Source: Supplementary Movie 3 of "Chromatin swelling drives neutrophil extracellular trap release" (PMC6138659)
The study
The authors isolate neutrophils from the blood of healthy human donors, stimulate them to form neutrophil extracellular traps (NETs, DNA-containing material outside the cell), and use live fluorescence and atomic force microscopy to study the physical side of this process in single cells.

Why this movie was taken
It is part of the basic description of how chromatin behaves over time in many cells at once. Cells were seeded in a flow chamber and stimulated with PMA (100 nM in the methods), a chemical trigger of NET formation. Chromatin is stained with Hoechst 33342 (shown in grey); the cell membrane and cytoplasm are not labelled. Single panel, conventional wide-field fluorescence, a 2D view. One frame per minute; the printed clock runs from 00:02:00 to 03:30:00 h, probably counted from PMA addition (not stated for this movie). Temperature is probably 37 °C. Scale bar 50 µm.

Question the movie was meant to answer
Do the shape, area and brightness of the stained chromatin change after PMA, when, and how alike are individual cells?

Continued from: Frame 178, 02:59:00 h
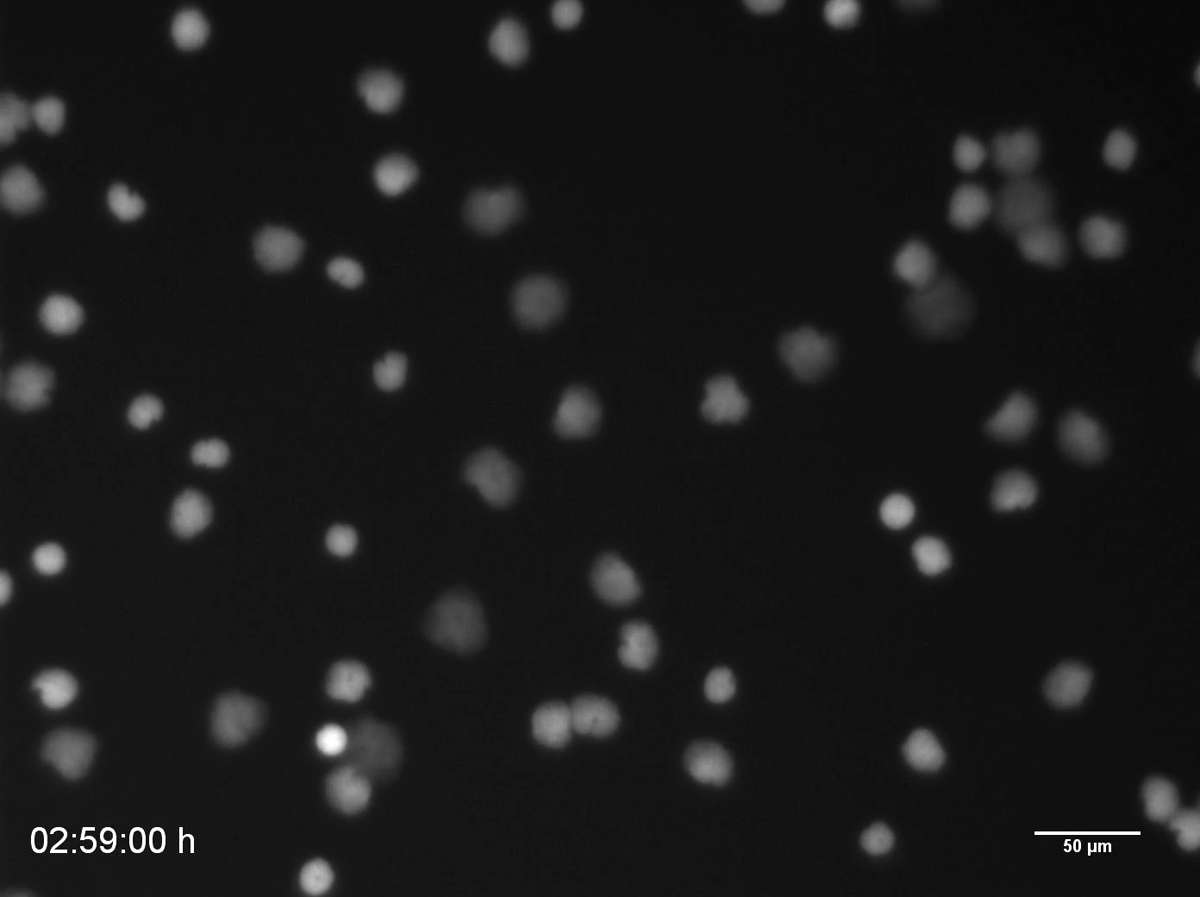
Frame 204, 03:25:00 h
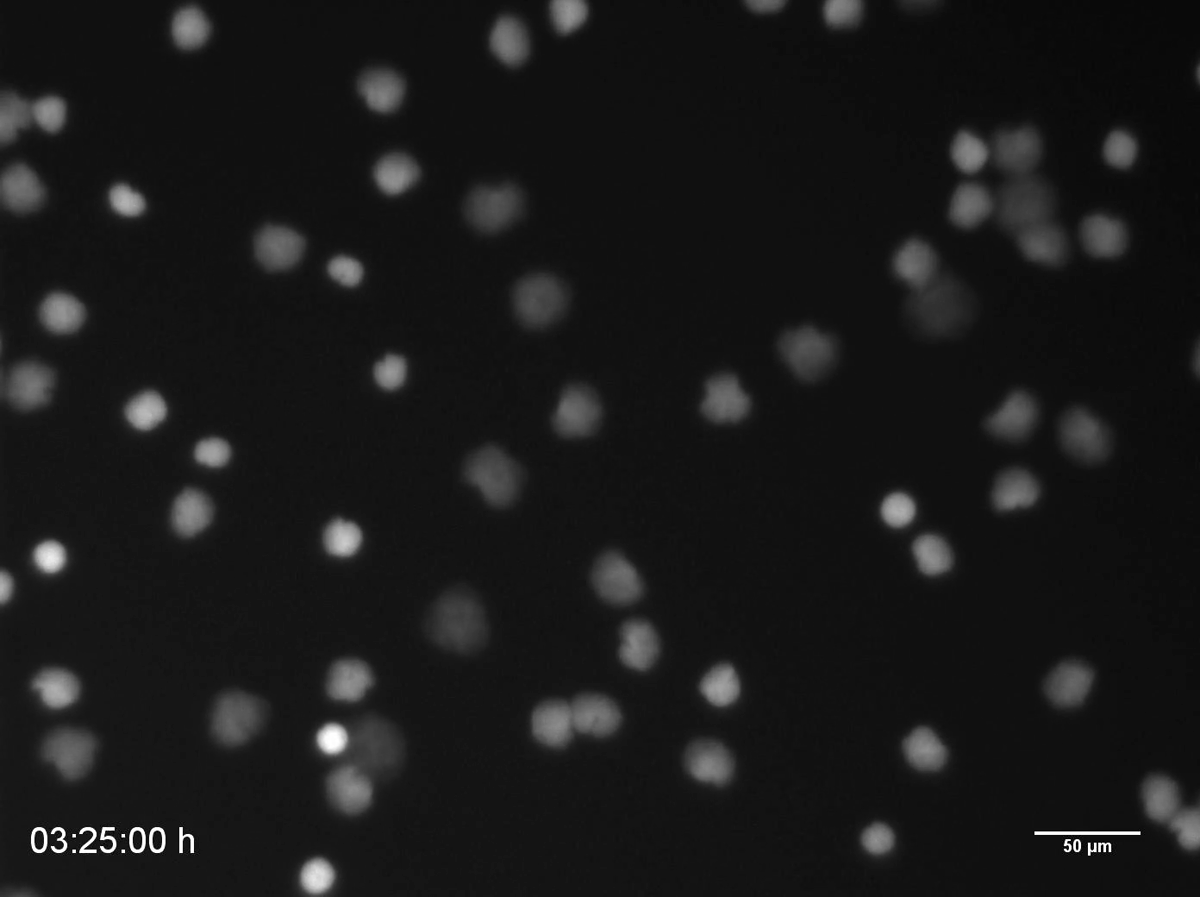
The neutrophil population is still releasing chromatin slowly: about five more cells expand, all between about 3:13 and 3:24, somewhat more than in the previous interval. One shows the whole late sequence: its notched nucleus draws into a brighter disc by 3:08, stays compact at 3:12 and is wide and bright by 3:16. The short pause suggests this cell's cortex and membrane yielded soon after rounding. Another disc widens from roughly 16 to 19 µm between 3:16 and 3:21 while its total Hoechst signal rises by about half, again as expected if a barrier suddenly fails.

Several nuclei I called stalled are moving too. Kidney-shaped and bilobed ones lose their notches and become rounder or more compact, so decondensation and rounding are probably slow in these cells rather than arrested. Two discs brighten steadily without expanding, one of them shrinking slightly, as if dye enters while the chromatin stays confined.

The long-delayed nucleus beside an expanded body remains a bright disc about 65 min after rounding, so loosened chromatin alone does not guarantee release. The largest opened bodies barely change in size but keep dimming a little, consistent with a gel near swelling equilibrium.

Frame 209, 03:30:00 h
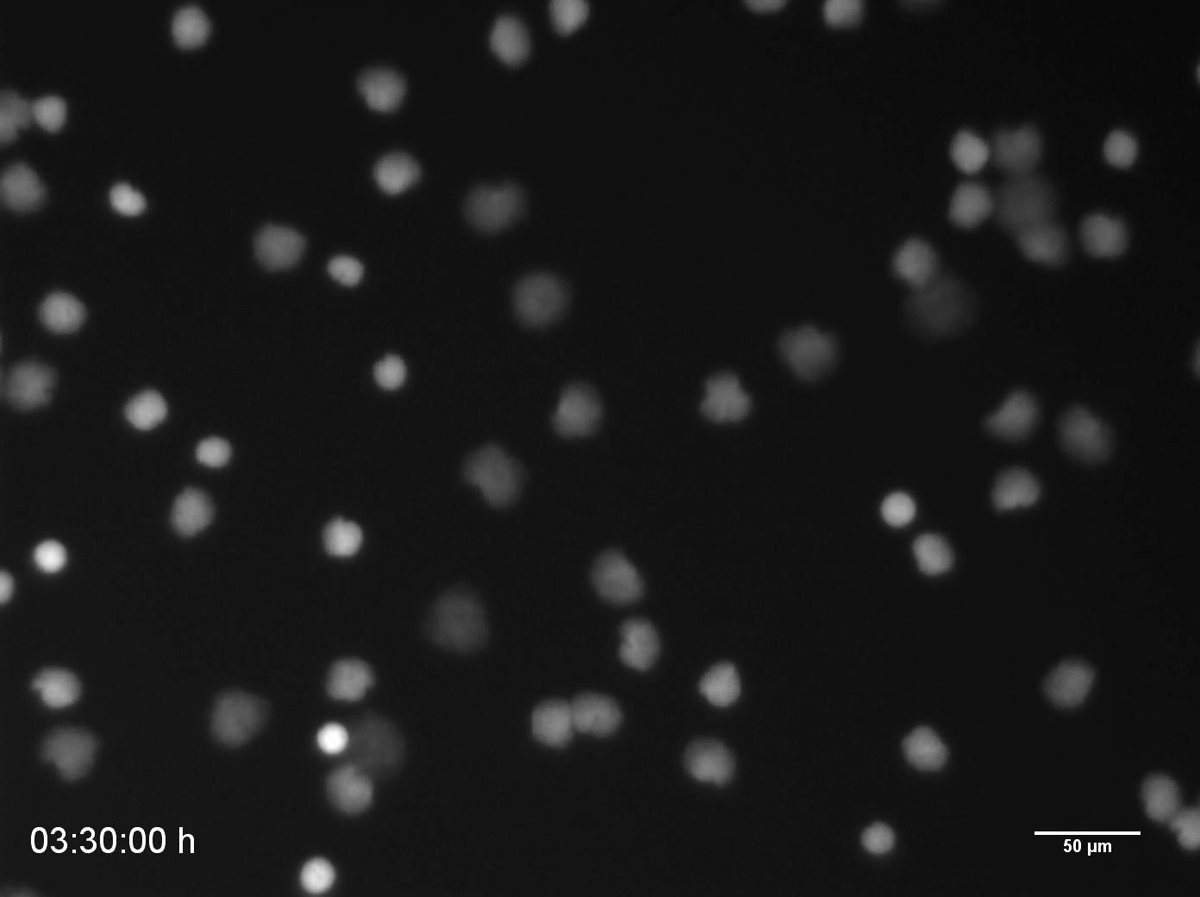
The neutrophils make no clear new transition in these last five minutes: no chromatin body expands abruptly, and changes in outline or brightness are slight. This does not prove that release has ended, because about five expansions per 26 minutes predicts only one in so short a window.

The long-delayed nucleus beside an expanded body is still a compact, bright disc about 70 minutes after rounding, and a few other bright discs also stay closed. Their chromatin has lost its lobes but remains confined, probably by cortex or membrane. Since several of these discs have already gained as much Hoechst signal as opened cells, that membrane may be leaky rather than intact. The largest, dimmest bodies, about 30 µm across, hold their size, as expected of a swollen gel near equilibrium.

Across the movie, PMA changes chromatin shape, area and brightness in essentially every neutrophil, but not in synchrony. Onset ranges from about 25 minutes to over two hours, and the rounded pause from about 7 to 50 minutes in cells that opened, longer in some that did not. Decondensation is therefore nearly universal, while probable rupture, seen in about four-fifths of cells and unproven without a membrane label, depends on each cell.

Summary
PMA bypasses receptors and activates protein kinase C. In other work, the resulting oxidants, granule enzymes and histone changes loosen chromatin. Here about 55 neutrophils go from condensed, lobed nuclei (0:02) to mostly swollen, opened chromatin (3:30), each on its own schedule. In the lag phase, lobes shift but stay condensed. The first nuclei swell and dim at about 25-28 min. Roughly a third have begun decondensing by 0:49, 70% by 1:15, about 90% by 1:41 and all by about 2:30.

Lobes fuse into a dim, swollen body, which often draws in to a brighter disc, probably because the cell rounds up. About four-fifths then expand abruptly, within 2-3 min, typically from about 14 to 19 µm. In nearly all of them the total Hoechst signal jumps at the same time, usually by 1.4- to 2.3-fold, although DNA content cannot change so fast. Release through a ruptured plasma membrane, with sudden dye access, is the likely cause, and chromatin swelling pressure probably drives it, but the membrane is unlabelled. Opened bodies then widen and dim slowly, the largest levelling off near 30 µm. Roughly eleven bodies have still not opened at 3:30.

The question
Yes: chromatin shape, area and brightness all change. Shape goes from lobed (0:02) to smooth or irregularly rounded (2:07 onward). Area rises, often dips at rounding, then jumps. Brightness creeps up during the lag (probably dye loading), falls with swelling, usually rises at rounding, goes either way at opening, then falls.

Individual cells follow a similar order but not the same timing: onset ranges from about 25 min to over 2 h, and the rounded pause from about 7 to 50 min in cells that opened, over 70 min in one that did not. The 0:49 frame, with lobed and swollen nuclei side by side, shows this best.

The movie answers clearly for shape, area and asynchrony, but only partly for brightness, since wide-field signal mixes DNA density, depth, focus and dye access. It dates chromatin expansion to within a few minutes but cannot prove rupture.

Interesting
Early responders form the largest, dimmest bodies, and this is not only because they have longer to swell: they are also larger when compared at 30 or 60 min after opening (rank correlation with onset about -0.5). Early cells may loosen chromatin more completely. Confidence is moderate, since cell size is unknown. Test: relate onset to histone citrullination, elastase and cell volume.

Dye entry and chromatin expansion usually coincide but can separate. A few cells gain Hoechst signal gradually over 20 min or more; one of these expands about 25 min after its signal levels off, and some never expand. Probably the membrane can leak while the cortex still holds the chromatin. Confidence is moderate. Test: add an impermeant DNA dye with membrane and actin labels.

One nucleus touching an expanded neighbour stays lobed past 2:07, then remains a bright disc through 3:30. Contact with probable NET material is therefore not sufficient to trigger rapid release; strong cortex or weak decondensation could explain the delay. The observation is firm, but rests on one cell. Test: measure stiffness by atomic force microscopy and add purified NETs to neighbours.

Lobes rearrange in both directions before visible decondensation. Cytoskeletal forces during spreading probably move them, perhaps independently of NET formation; confidence is low. Test: image unstimulated cells and inhibit actin or microtubules.

